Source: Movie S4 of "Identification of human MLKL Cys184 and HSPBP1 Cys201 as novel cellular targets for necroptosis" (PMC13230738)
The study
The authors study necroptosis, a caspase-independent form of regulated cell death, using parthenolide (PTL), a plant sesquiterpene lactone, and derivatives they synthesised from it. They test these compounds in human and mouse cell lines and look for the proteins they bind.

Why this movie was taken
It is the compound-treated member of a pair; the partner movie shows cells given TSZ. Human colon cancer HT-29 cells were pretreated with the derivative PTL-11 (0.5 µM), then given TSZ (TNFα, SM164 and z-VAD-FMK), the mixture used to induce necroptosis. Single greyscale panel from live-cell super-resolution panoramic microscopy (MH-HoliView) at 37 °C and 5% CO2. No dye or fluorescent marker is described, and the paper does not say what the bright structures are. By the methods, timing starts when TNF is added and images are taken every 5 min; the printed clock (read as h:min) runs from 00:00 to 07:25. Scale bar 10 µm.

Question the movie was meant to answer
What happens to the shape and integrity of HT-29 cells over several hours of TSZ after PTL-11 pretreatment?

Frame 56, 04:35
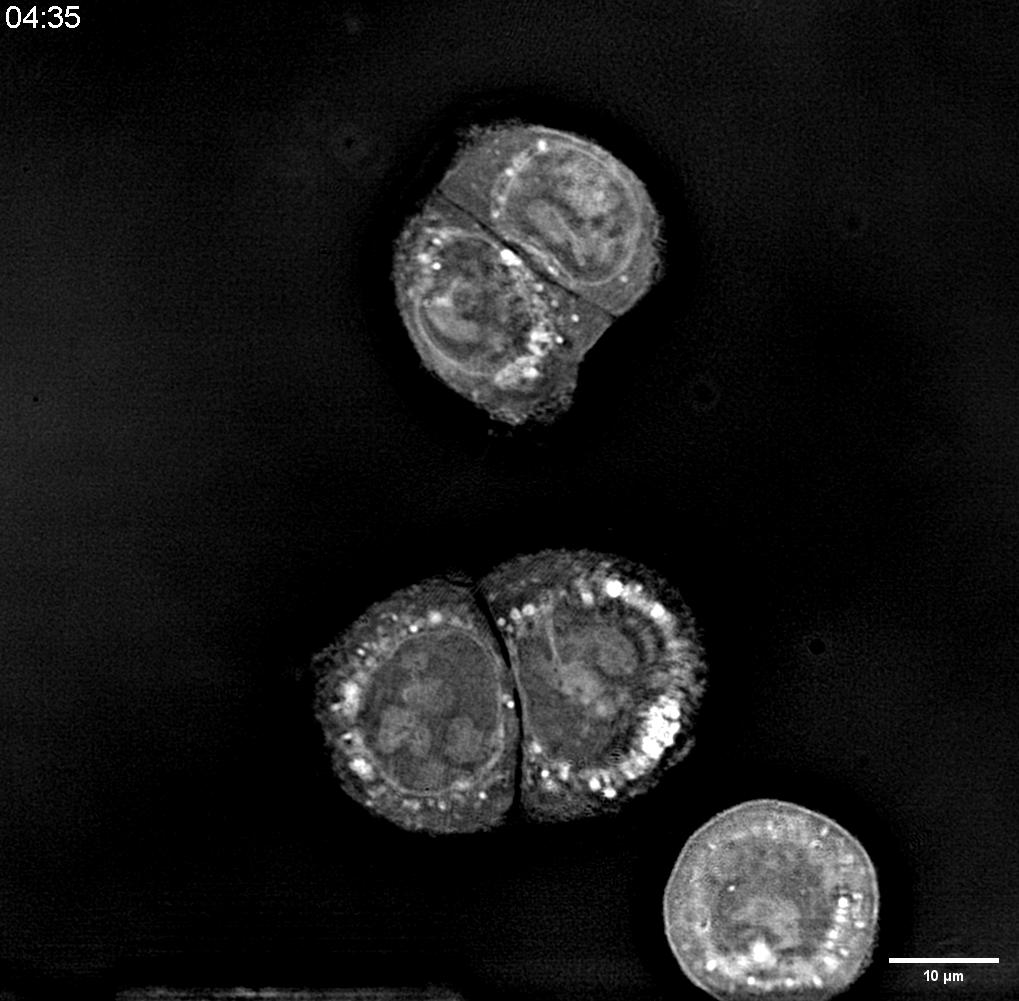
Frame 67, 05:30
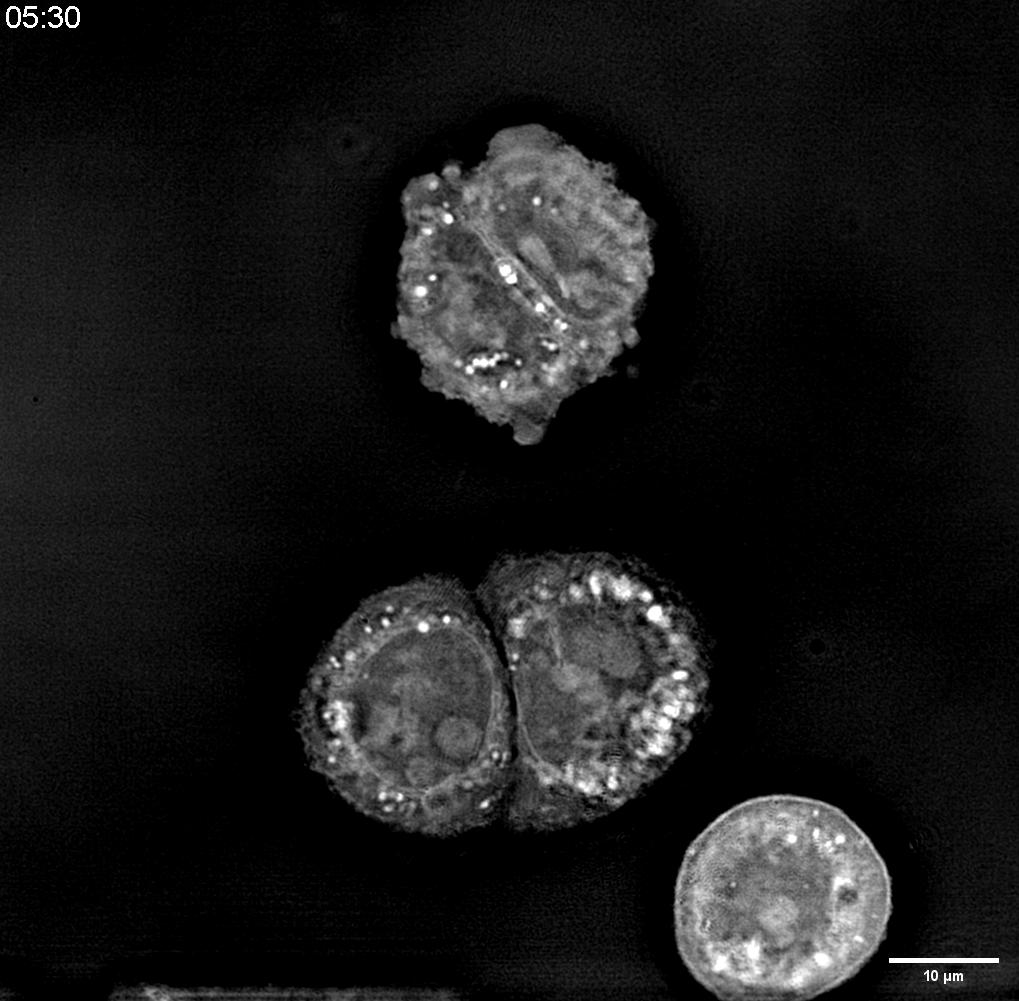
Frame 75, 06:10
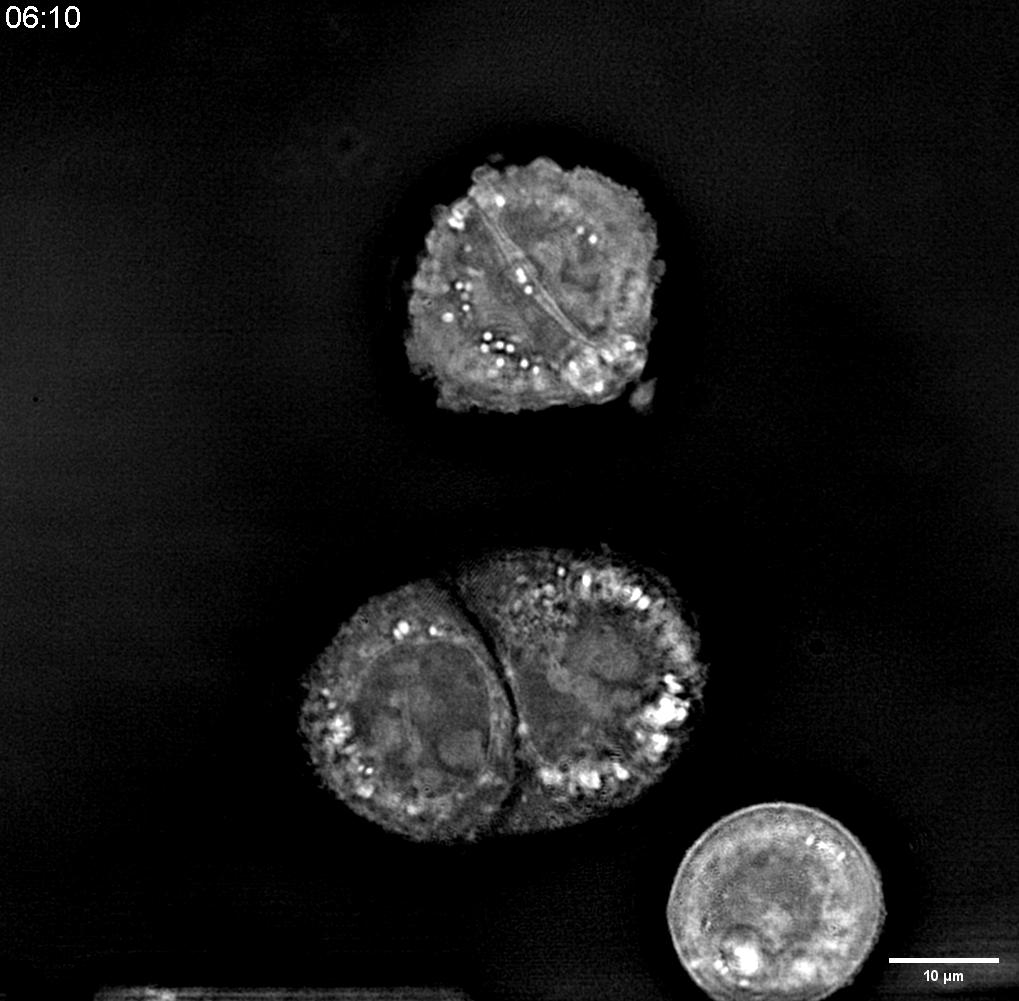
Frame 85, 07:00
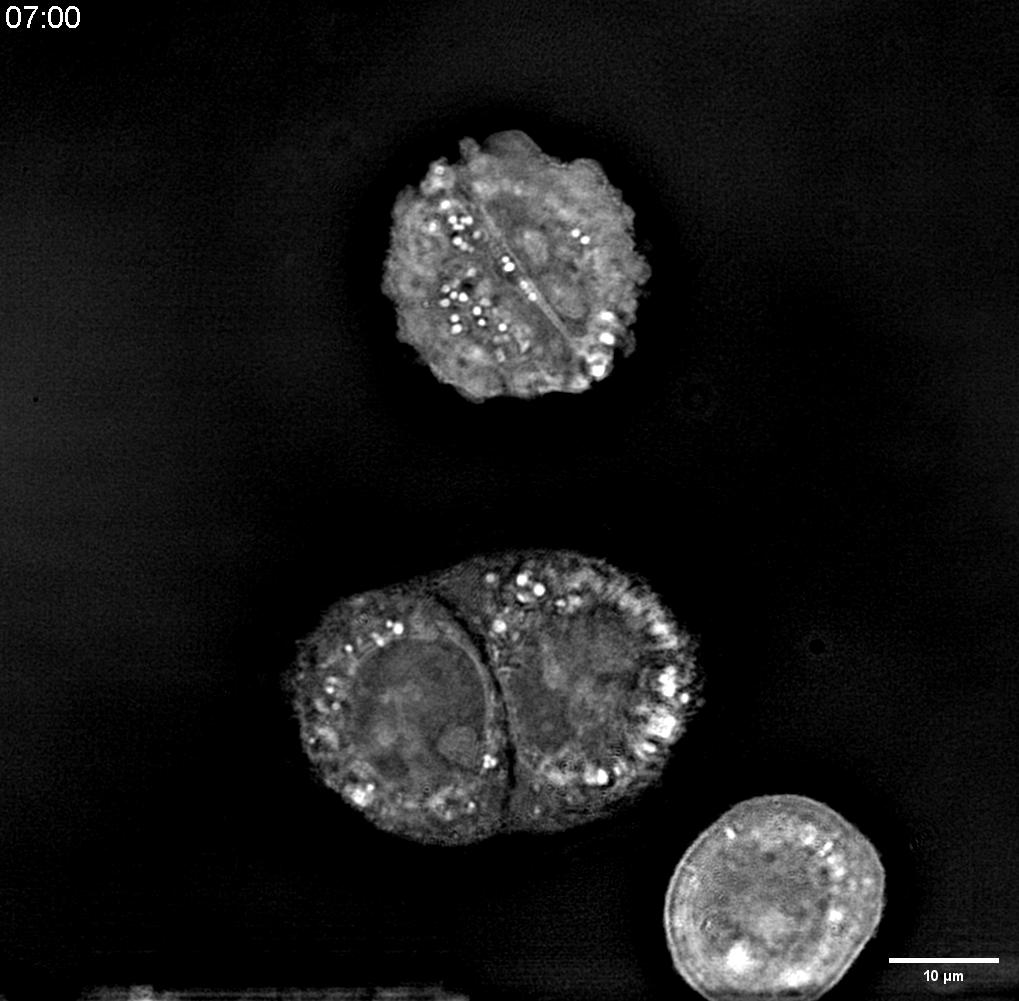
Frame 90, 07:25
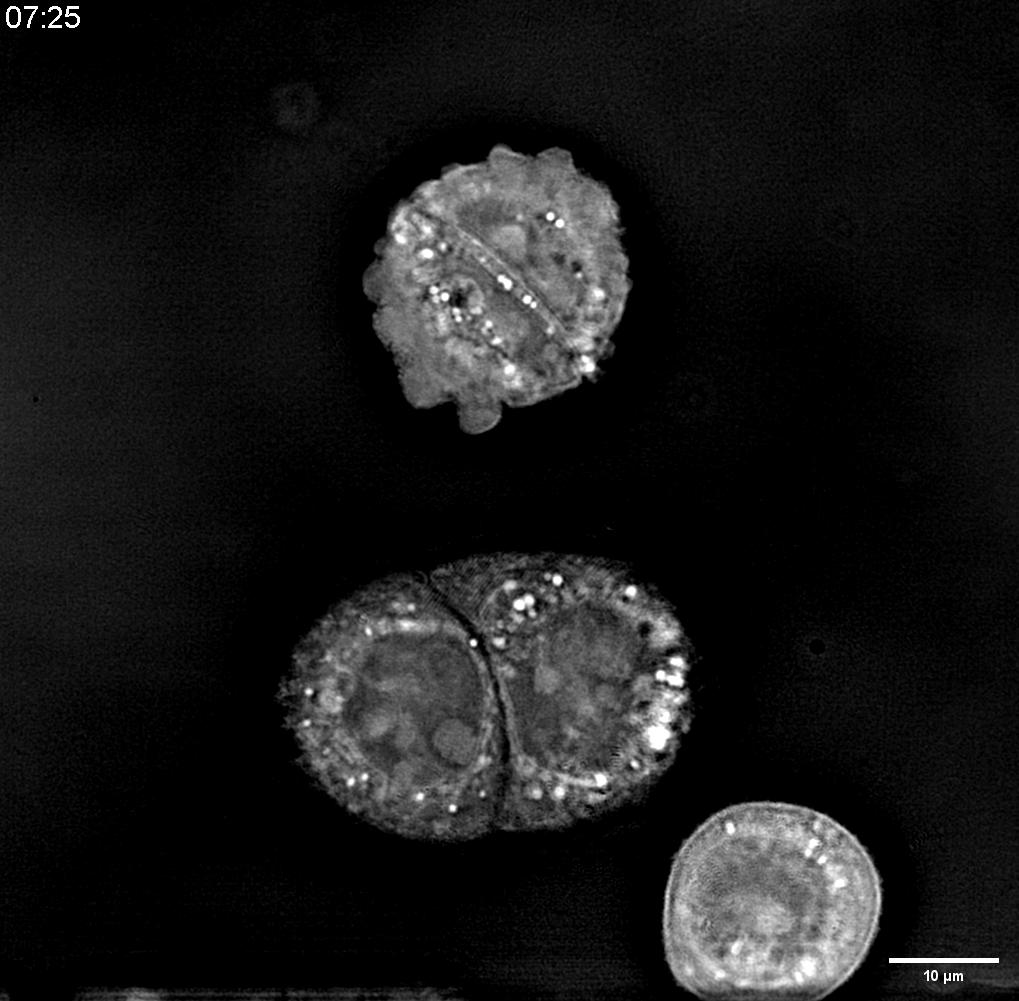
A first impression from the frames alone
Two daughters that had furrowed, rejoined and re-formed nuclei lose their visible boundary about 3.5 h after furrowing. Seen: a furrow splits the upper cell by 01:30, and a dark cleft is sharp from about 03:00 to 04:50. By 05:05 the cleft cannot be told from cytoplasm, while the central pair's cleft stays sharp in the same images. Known: an uncut bridge can let a furrow regress late and leave a binucleate cell. Published work also links caspase-8 and RIPK1 to PLK1 activity and chromosome segregation in mitosis, and parthenolide is reported to affect tubulin detyrosination. Inference: the daughters merged, and z-VAD, SM164 or PTL-11 could have disturbed abscission. A tilted or very tight contact would look the same. If merging is real, a compound that blocks death could reveal a division defect that lysis would otherwise hide.

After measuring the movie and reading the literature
Daughter cells' visible border fades; merging is unproven
After one cell divided, the dark gap between its two daughters faded about 3.5 hours later, but in a sister movie 2 of 4 measured contacts between separate cells were equally invisible before opening, so the daughters more likely pressed tightly together than merged.

The tests that would decide this, a membrane label or dye exchange between daughters, cannot be run on one unlabelled plane. The evidence below concerns one division and one pair of cells.

The upper cell rounds, elongates at 01:25 and is furrowed by 01:30; the daughters flatten together and rebuild nuclei. A dark cleft then crosses their contact. The first reader was right that it later disappears. At the upper-left end its contrast falls from -0.43 at 04:55 to -0.12 at 05:05 and -0.08 at 05:10, no deeper than random lines. The lower-right end was weak throughout, and a dark slot between the nuclei lasts until about 05:15. The central pair keeps its cleft, -0.57 to -0.93.

Does a lost cleft mean a lost membrane? Movie S1, TSZ without PTL-11, says not necessarily. In 2 of 4 contacts measured, cells that later parted had a border at the level of random lines: one at -0.05 to -0.15 before opening at -0.65, one at -0.03 to -0.28 before parting at -0.49 and -0.90. The other 2 of 4 were partly visible before they opened, which speaks against a simple rule that tight borders always vanish. None of these pairs was freshly divided. The S3 colony looks similar by eye only, and S2 borders stay visible by eye.

Other signs lean the same way but are weak. The upper-left end fades before the middle, as sealing margins would. None of 22 droplet tracks near the interface crossed it, though flattened nuclei would also block them. A line seems to pass beyond the nuclei in some frames, but nuclear envelopes explain most of the bright double line. Against adhesion, the cytoplasm at both ends shows no line at frames 62-64 and the pair never parts again.

I put tight re-adhesion at 72%, true merging at 18% and focus or tilt as the main cause at 10%. A drug effect on division is about 3%, within merging, and wholly untested.

The source paper's text passages and legends read do not mention the division or the border. Fig. 1 and Fig. 7 do not show it. The image of Supplementary Fig. 5A could not be opened. The nearest opened paper describes ordinary return of MDCK daughters after mitosis; papers on SM-164, zVAD and SVBP do not show this merging in the passages read. What remains is a caution: binucleate cells should not be scored from unlabelled contrast alone.

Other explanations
1. True late furrow regression giving a binucleate cell, 18%. For: no line in the cytoplasmic ends, common rounded outline, abutting nuclei, no later separation, 2 of 4 S1 contacts not fully invisible. Against: the other 2 of 4 S1 contacts look the same and later part; ends fade before the middle; 0 of 22 near-interface droplet tracks cross. A bridge outside the plane is not excluded.
2. Tilt or focal shift as the main cause, 10%. For: blebbing and changed nuclear appearance from frame 65. Against: nuclear envelopes stay sharp at frames 60-64 while the cleft fades. One plane only, so not testable further.
3. Global display or focus artefact: below 1%, since the central pair keeps its cleft.
A drug-caused abscission defect is a subset of rival 1, about 3%, and untested: one division, no vehicle or single-drug arm, no midbody marker.

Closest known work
Nearest opened: PMC4696517. MDCK cells round, divide, and daughters return to the confined space. Same ordinary sequence of rounding and reintegration; it does not address border visibility. Left as new here: only one example of a daughter border fading in label-free contrast, no new biology shown.
PMC6375735 (opened): RIPK1/caspase-8 complexes in mitosis, including HT29; SM-164, zVAD/QVD or RIPK1 inhibition cause chromosome alignment and anaphase defects in HT1080 and RPE-1. Same drugs as in TSZ; keyword searches found no cytokinesis, furrow, binucleate or multinucleate result.
PMC11709099 (opened): loss of SVBP function causes cytokinesis failure and binucleate cells; parthenolide splits centrosomes. Passages read do not show parthenolide-caused binucleation, and PTL-11 is a different compound.
PMC5192180 (abstract only): abscission checkpoint failure gives binucleate cells, the known form of rival 1.
PMC6922317 (abstract only): label-free refractive-index imaging of droplets and dividing cells.

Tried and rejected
Outline shape: eccentricity fell from 0.74 to 0.41 by frame 64, equally expected of fusion and compaction. Brightness either side of the cleft: noisy, already near equal in several earlier frames, no mixing test. First central-pair tracker was misplaced and is replaced by a check. The upper-pair tracker at frames 50-52 sat off the cleft (-0.03 to -0.06 while the cleft is visible by eye), so those frames are not used. Two S1 contacts did not match my reading: the lower contact (-0.19 to -0.36) and pair B (-0.13 to -0.48) were partly visible before opening. Droplet tracking found 0 crossings but lacks a positive control and would miss jumps over 10 px in 5 min.

